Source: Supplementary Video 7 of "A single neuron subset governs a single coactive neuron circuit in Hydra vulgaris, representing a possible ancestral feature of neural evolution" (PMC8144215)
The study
The authors made transgenic Hydra (strain AEP) expressing the calcium indicator GCaMP6s in neurons that use particular genes of the Hym-176 neuropeptide family, to find out what each neuron subset does.

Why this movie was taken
It shows the Hym-176B::GCaMP line, in which GCaMP marks the Hym-176B-expressing neurons of the outer layer (ectoderm) of the body column. It is a higher-magnification part of an earlier movie and was used to track individual neurons. No drug treatment is mentioned. One greyscale panel: bright spots are GCaMP signal, brighter when calcium rises. The live animal lies between two glass slides 0.1 mm apart under a fluorescence dissecting microscope. Recorded at 30 ms per frame; played at real-time speed; about half of the file's frames are repeats. No clock, scale bar or labels are visible in the two frames seen, and which end is the head is not marked.

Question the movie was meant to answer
When and where do the labelled neurons change in brightness, how do they compare with one another, and does this relate to any change in the animal's shape?

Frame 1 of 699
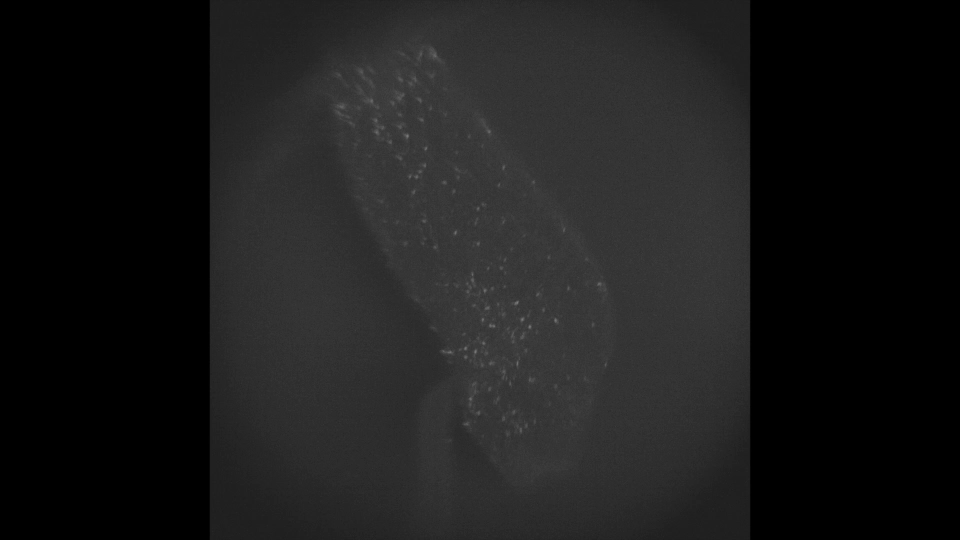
The system is the outer nerve net of a living Hydra, seen through the neurons that use the Hym-176B neuropeptide gene. Hydra has no brain. Its neurons lie scattered among epitheliomuscular cells, which serve as both skin and muscle. In the ectoderm, the contractile fibres of these cells run along the body axis, so exciting them shortens the animal, while the circular fibres of the endoderm can oppose them and help it lengthen. In other work, the Hym-176B promoter marks body-column and hypostome neurons assigned to the contraction-burst circuit, whose members are thought to be linked by circuit-specific gap junctions (PMC10942621). GCaMP6s brightens when calcium rises, as it does during firing, so the recording can test whether this subset fires as one unit and whether its firing precedes shortening.

The column is broad. In the wider recording this movie is taken from, the same animal begins much longer and thinner and then shortens and thickens, so here it is probably still partly shortened. The labelled neurons appear as separate, modestly bright cell bodies, some with short processes, denser towards both ends than in the middle. The brightness differences among them could come from indicator expression, focal depth or calcium level, so one frame cannot separate resting from active neurons. Very faint tentacles leave one end, and the wider recording confirms that this is the head. The tentacle-like extension lies beside the opposite, foot-ward end, so it is probably not part of the head's tentacle ring; it could be a stalk or bud, but its identity is not settled.

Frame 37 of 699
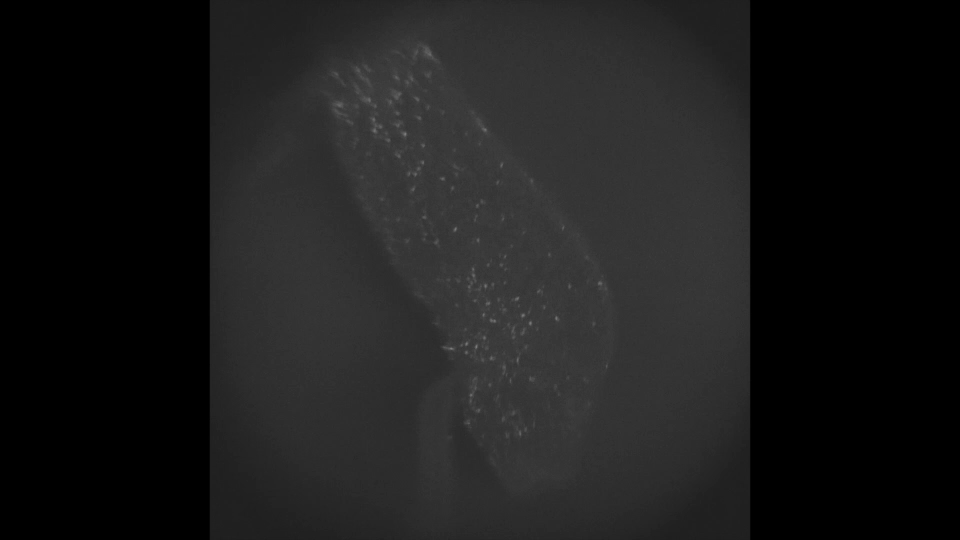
The Hym-176B neurons stay quiet for about half a second and then begin to fire in the last exposure of the interval. Until then the same cell bodies keep about the same brightness relative to their neighbours, with no shared flash and no wave passing along the column. In the final 30 ms exposure most of the column brightens slightly together, while the cells nearest the foot-ward tip have barely changed. The stable differences between cells beforehand more likely reflect expression or depth than firing, though single weak spikes could go undetected.

The column does not shorten. The outermost neurons move about 1% further apart, nearly all of it in the foot-ward half. Relaxing ectodermal longitudinal muscle, perhaps with endodermal circular muscle squeezing, could cause this, but slight bending or sliding between the slides could contribute. Lengthening during quiet fits a link between this subset's firing and contraction, but does not test it.

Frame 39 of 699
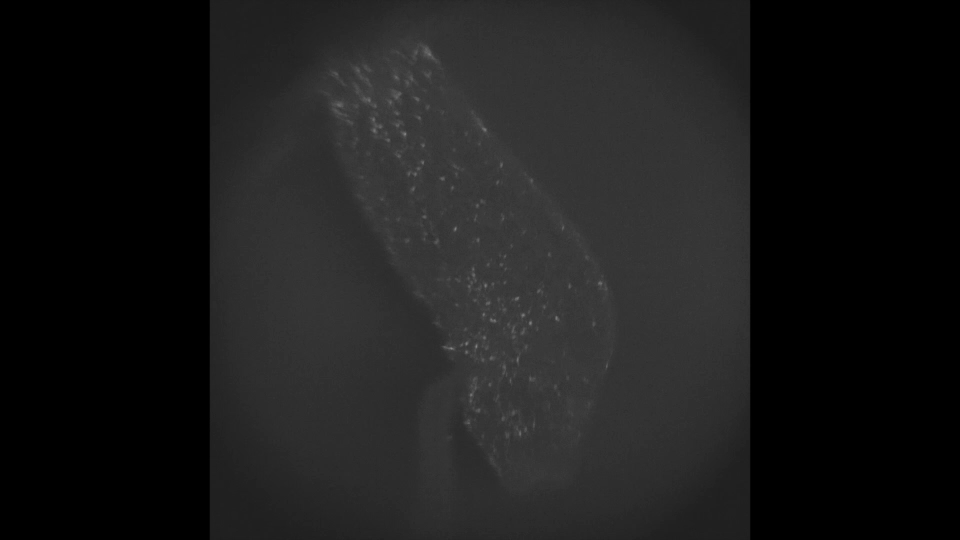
The Hym-176B neurons are firing: calcium climbs throughout the labelled population, with more than half of the full rise reached only two exposures after it began. Cell bodies in both halves brighten, and thread-like processes and both body margins become easier to see. Dim cells and fine processes gain proportionally more than the brightest cell bodies, perhaps because steady fluorescence in bright somata masks part of the change. The neurons nearest the foot-ward tip started slightly later than the rest but have almost caught up, a lag of about one exposure. Such near-simultaneous onset over the whole column suggests electrical coupling among these neurons, probably through gap junctions, although a fast wave from the head-ward side could be missed at this frame rate.

The neurons hold their positions, so the calcium rise comes before any visible shortening, as expected if firing drives the longitudinal muscle.

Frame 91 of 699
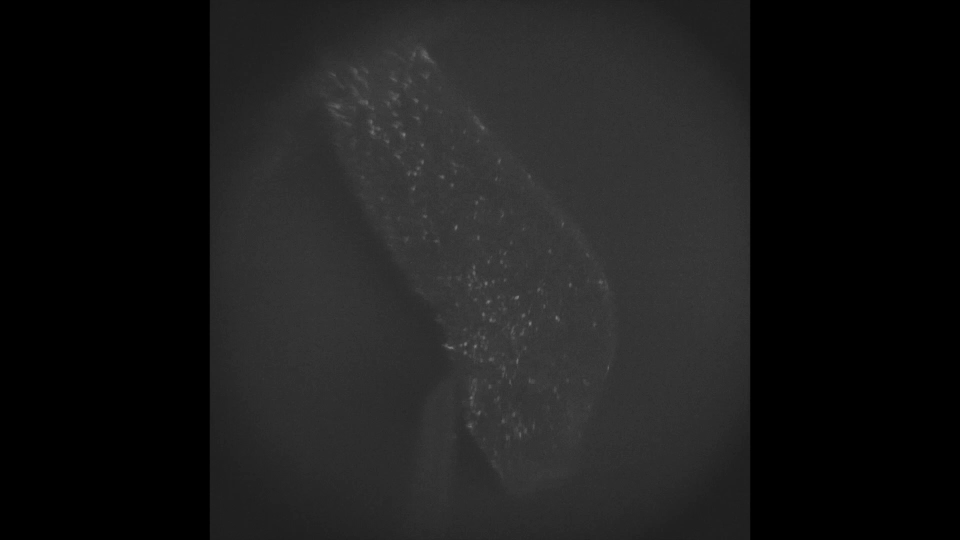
The Hym-176B neurons complete one calcium pulse and are well on the way back to baseline. Calcium keeps rising for about 0.2 s after onset, leaving nearly all labelled cell bodies about a quarter brighter than before, together with the threads and the body margins. It then falls along the whole column, reaching half of its peak rise about 0.6 s later. A quick rise followed by a slow fall fits GCaMP6s after a brief discharge, with calcium being pumped out and the indicator slowly releasing it. Nearly every tracked neuron takes part, so this is a shared discharge rather than a few active cells.

No second rise builds on the first. The tissue responds weakly: the slow lengthening that preceded the pulse almost stops, because the head-ward half starts to compress, by a little over 1%, while the foot-ward half goes on stretching more slowly. If the pulse excited longitudinal muscle, it was enough to brake the elongation but not to shorten the animal.

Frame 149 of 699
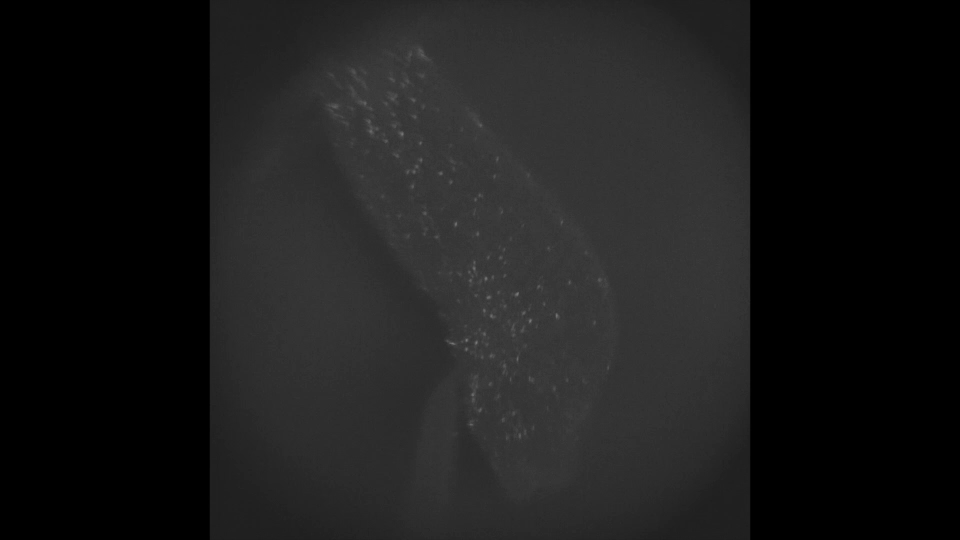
The Hym-176B neurons sink further toward baseline over roughly 0.9 s, with no second discharge. Cell bodies along the column dim slightly or hold steady, and the faint glow along the body margins and between cells keeps fading with no travelling front. Such a slow, shared decline fits calcium clearance and GCaMP6s unbinding after the small pulse, although slight defocus could contribute.

Meanwhile the tissue changes shape a little. Neurons in the middle of the column and in the dense group near the tentacle-like extension move slightly toward the opposite end, while those nearest the adjacent tip barely move, and that tip becomes narrower and reaches a little further out. This end is therefore stretching locally, while the other half is perhaps minimally shorter. Longitudinal muscle there is probably relaxing, perhaps with circular endodermal muscle squeezing the tip outward; tilting between the slides is an alternative. Lengthening while these neurons are quiet again agrees with a contraction-linked role, but no clear contraction has yet tested it.

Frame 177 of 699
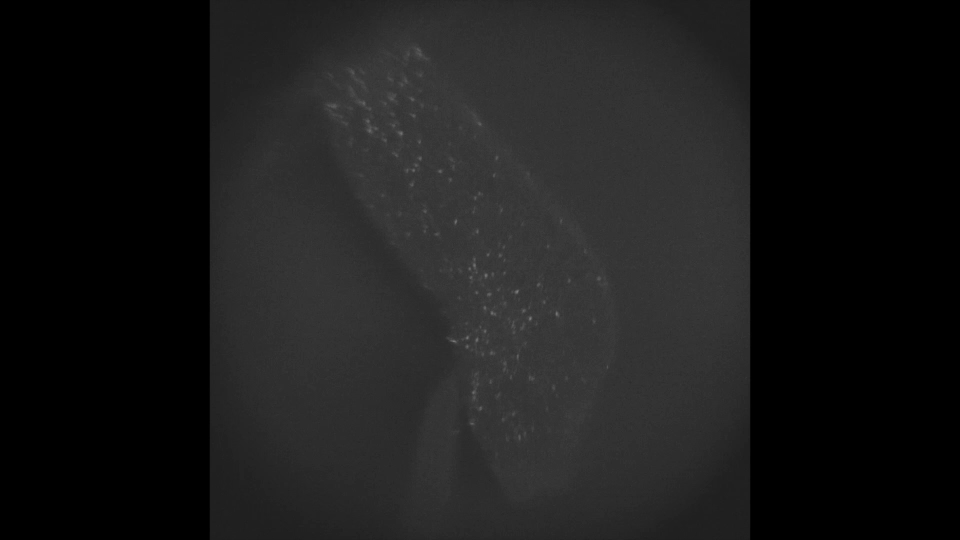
The Hym-176B neurons stay near baseline for roughly another 0.4 s. The same cell bodies keep their relative brightness in the dense groups and in the sparse middle, and the threads between them stay faint. No cell or cluster flashes, so the earlier small pulse still looks isolated rather than the first step of a growing burst, although single weak spikes could be missed.

The slow tissue movement continues. Neurons in the middle of the column and beside the tentacle-like extension creep a little further toward the opposite end, while the cluster nearest the adjacent tip stays almost still. The tissue between them is therefore still stretching slightly, and the other half is becoming fractionally shorter. Its steady, local course without a calcium rise suggests slow changes in muscle tone or internal fluid pressure, perhaps under circular endodermal muscle, rather than a response to this subset firing. Slight tilting remains possible. The column as a whole has not contracted.

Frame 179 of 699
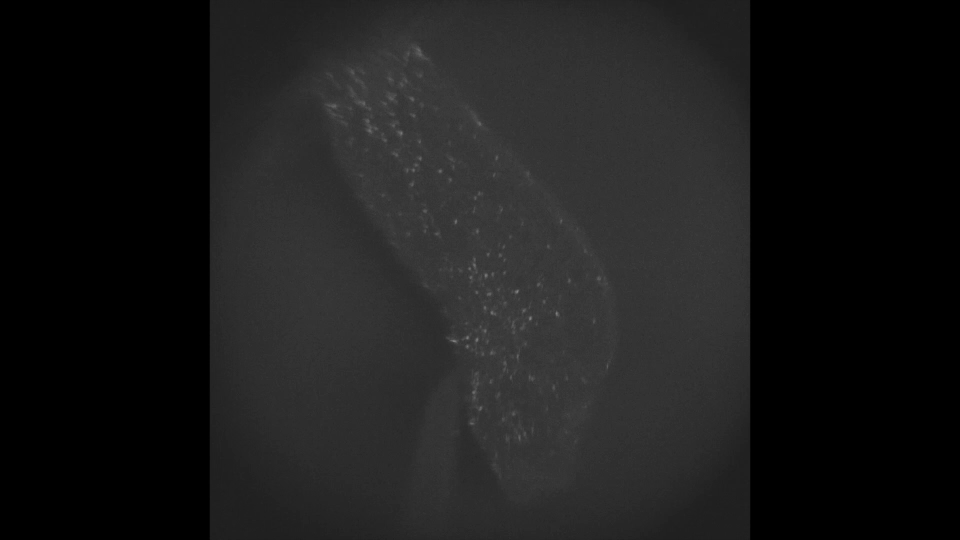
The Hym-176B neurons fire a second calcium pulse, about 2.1 s after the first. Within a single exposure, cell bodies along the whole column brighten, thin processes between them sharpen, and both body margins light up where the nerve net is seen edge-on and many fine neurites overlap. The rise already reaches a third to a half of its final size in every part of the column, including the tip near the tentacle-like extension, with no visible travelling front. The foot-ward cells are no later than the others this time, so the slight lag at the first pulse does not mark a fixed direction. Such near-simultaneous onset suggests that the subset is electrically coupled, probably through gap junctions, although a fast wave could cross between exposures.

This repeat shows that the first pulse was not an isolated event. The neurons hold their positions, so the rise precedes any new shortening.

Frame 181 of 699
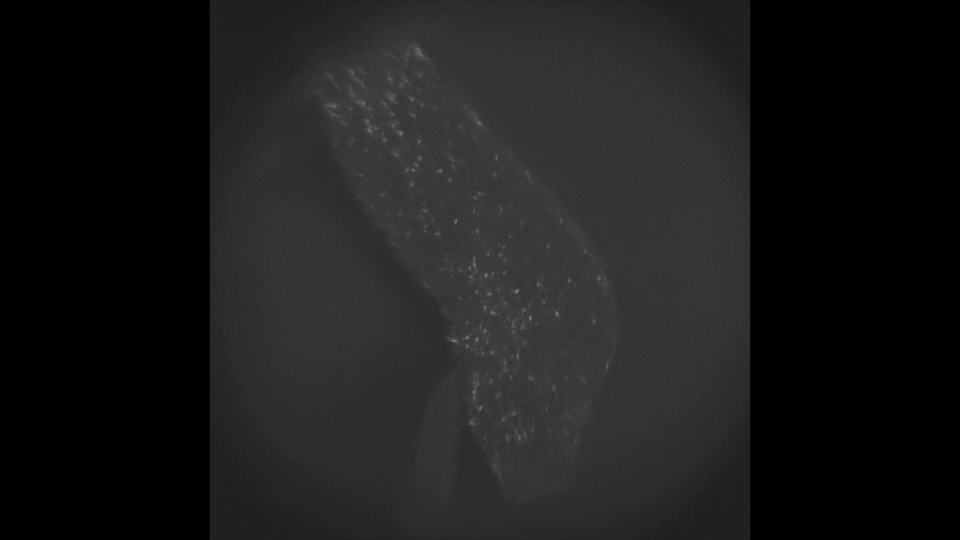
The second calcium pulse in the Hym-176B neurons is still rising in its second exposure, and every part of the column has now reached about 70% or more of its final rise. Cell bodies, the threads between them, both body margins and the tip near the tentacle-like extension all brighten further. The largest step is now in the head-ward group, which rose a little less in the previous exposure and is catching up. Because the whole column gains signal together, this looks like one discharge shared across the net, with differences between regions of about one exposure or less.

A climb lasting several tens of milliseconds fits the slow rise of GCaMP6s, so it may outlast the electrical event, and it cannot tell one spike from a few close together. The neurons keep their positions, so any contraction has yet to begin.

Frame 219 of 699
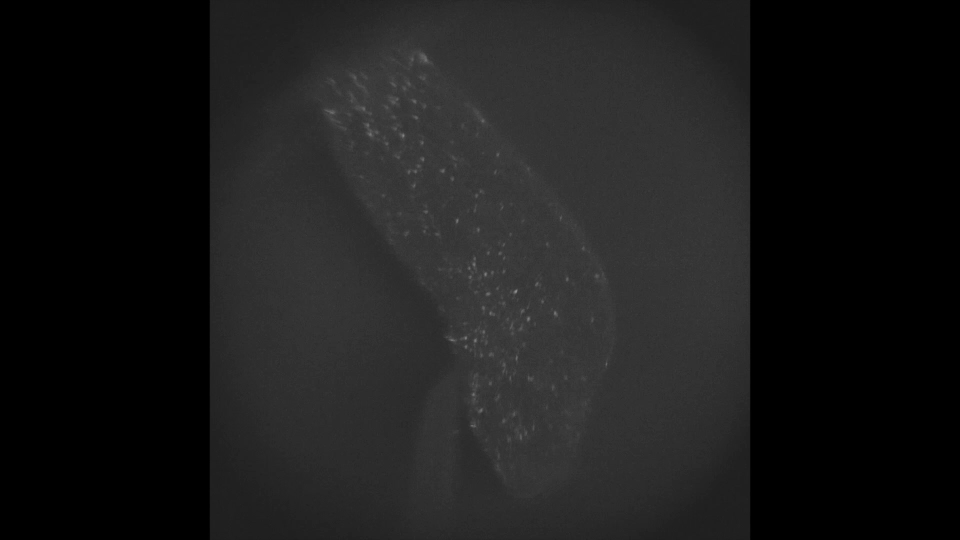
The column makes its first net shortening of the movie just after the second Hym-176B pulse. Calcium climbs for another tenth of a second, then begins to fall in cell bodies, threads and margins together, with no further discharge. Over these 0.6 s the outermost neurons move about 1.3% closer together. Neurons at the head-ward end move toward mid-column, the outermost furthest and the mid-column cells hardly at all, so the head-ward half compresses by about 3%; this graded movement means that tissue is shortening there, not that the whole animal is sliding. The foot-ward half stretches on, but more slowly, and its tip draws in only slightly.

The shortening sets in within about 0.1–0.2 s of the calcium rise, reversing a slow lengthening. This order, pulse before shortening, fits neurons exciting ectodermal longitudinal muscle, which responds more slowly than they do. The first pulse gave a weaker version, a halt in lengthening with slight compression in the same half. The link remains correlative, because this half was already creeping shorter beforehand and tilting between the slides could contribute.

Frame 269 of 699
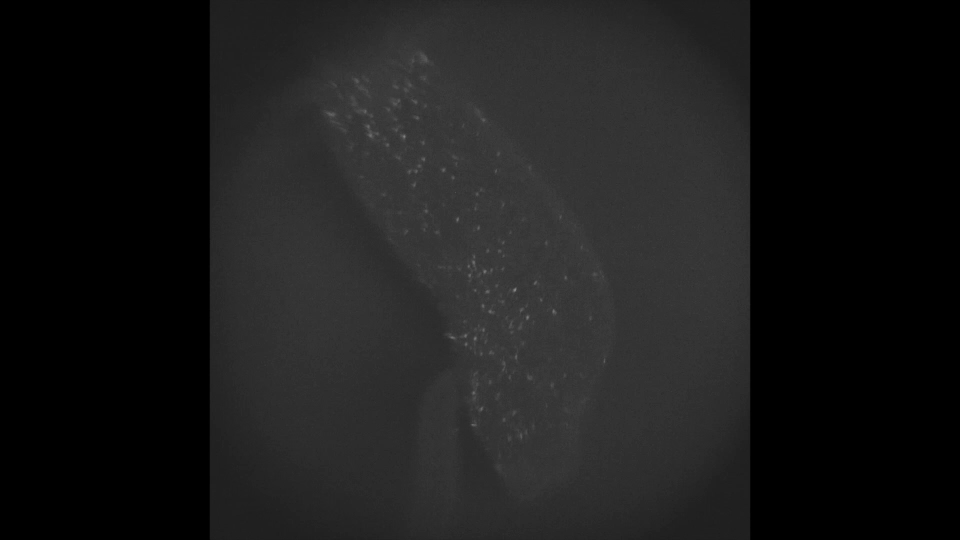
The Hym-176B neurons return toward baseline after their second calcium pulse, and over roughly 0.75 s no third discharge follows. The glow along both body margins, the threads and the cell bodies fade gradually in both halves of the column. This repeats the slow, shared decline after the first pulse, as expected from calcium clearance and GCaMP6s unbinding, although slight defocus may contribute to the loss of fine neurites.

The head-ward half still compresses a little, by about 2%: its outermost neurons edge inward while mid-column cells creep toward them. The movement is slower than just after the pulse, so the longitudinal muscle response is probably weakening or being held, and the tissue has not yet re-lengthened. Neurons near the opposite tip barely move. The mid-column creep resembles that seen between the two pulses, so part of this shortening may be slow muscle tone or fluid redistribution rather than a response to firing. The column as a whole has shortened by only about 2% since the pulse.

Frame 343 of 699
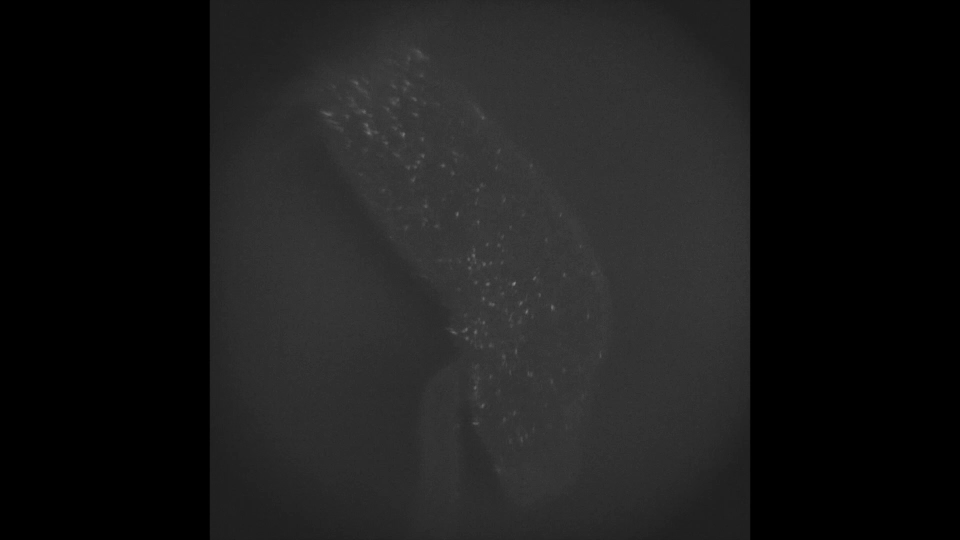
The animal re-lengthens slightly while its Hym-176B neurons stay quiet. Over roughly 1.1 s, gathering pace toward the end, mid-column cells creep away from the tentacle-like extension, while cells near the adjacent tip move the other way and that tip reaches further out. Tissue between them stretches, and neurons at parts of the far end edge outward too. The bent middle of the column narrows by a few percent. Thinning with lengthening fits a roughly constant-volume body whose longitudinal muscle relaxes, probably while endodermal circular muscle squeezes; tilting alone explains the opposing movements less well.

Calcium keeps falling gently: threads and margin glow fade, and no cell body or group flashes. About 2.5 s have passed since the second pulse, longer than the gap before it, so a regular rhythm is not evident. Slow stretching also followed the first pulse, so weak firing seems at most to interrupt elongation briefly.

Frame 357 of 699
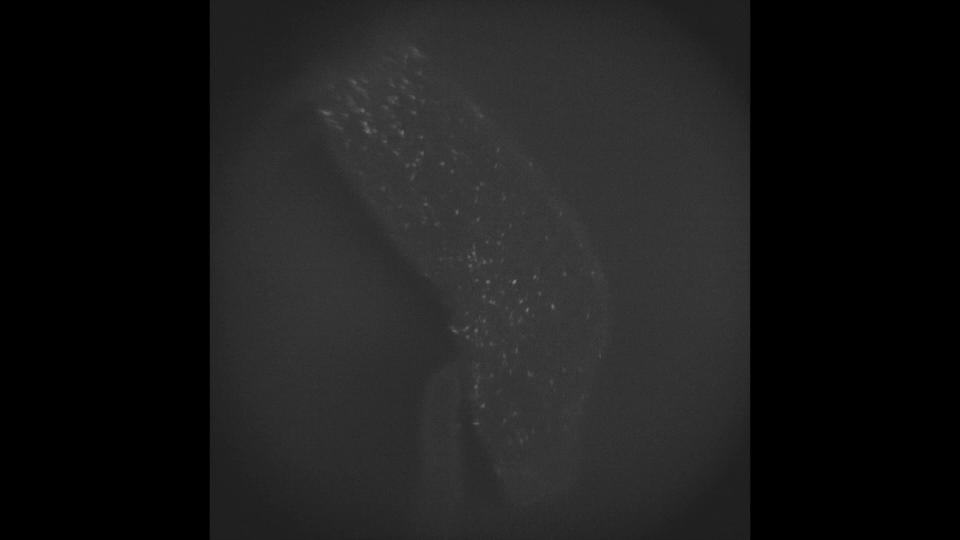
The column keeps lengthening while the Hym-176B neurons stay quiet for roughly another 0.2 s. Cells in mid-column and throughout the half away from the tentacle-like extension shift together by a small, similar amount away from it, while cells near the adjacent tip hold still. The stretch is therefore concentrated between that tip and mid-column, and the far half is mostly carried along. The neurons at the inner bend also edge inward, as expected if the tissue thins while it lengthens. Relaxing longitudinal muscle, probably with circular endodermal squeezing, fits this steady course, though a slight tilt could contribute.

No cell body flashes, and the remaining threads and margin glow soften slightly, continuing the slow fall in calcium or reflecting minor defocus. About 2.7 s after the second pulse, the subset still shows no third discharge, so this elongation proceeds without detectable firing by these neurons.

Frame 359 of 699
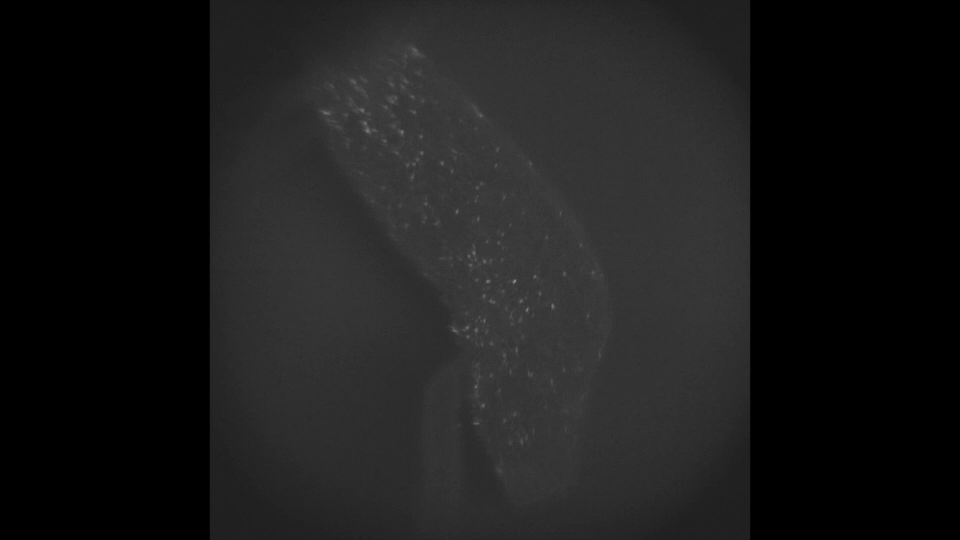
The Hym-176B neurons fire a third calcium pulse, about 2.7 s after the second began. Within one exposure, cell bodies along the whole column brighten and reach roughly 40–50% of their final rise, while fine processes sharpen between them, both body margins light up and faint signal returns toward the foot-ward tip. The head-ward and foot-ward groups rise almost equally, with no visible travelling front, as expected if these neurons are coupled into one network, though a fast wave could be missed.

The pulses are now spaced roughly 2.1 and 2.7 s apart, so my doubt about a rhythm was premature: the subset may fire slowly and somewhat irregularly, although three pulses are few. The neurons hold their positions, and this discharge arrives while the column is lengthening at about 4% per second. Whether the lengthening is cut off, as after both earlier pulses, will test the link to longitudinal muscle.

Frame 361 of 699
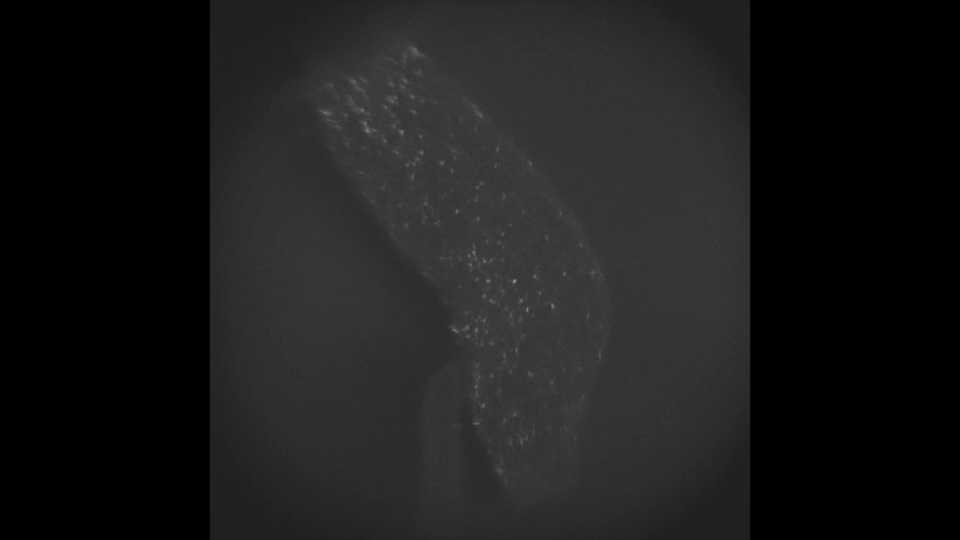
The third calcium pulse in the Hym-176B neurons is still building, two exposures after it began. Cell bodies, short processes and both body margins brighten further by a similar share in both halves, bringing the whole column to roughly 60–80% of its final rise, and faint signal strengthens at the edge of the foot-ward tip.

The head-ward group is marginally ahead of the rest, but at the second pulse it was marginally behind. A fixed conduction direction is therefore not supported. A nearly simultaneous discharge, followed by the slow rise of GCaMP6s, fits better.

The neurons hold their positions and the column has not shortened, so no muscle response has appeared yet. After the second pulse the tissue took a tenth to two tenths of a second to respond.

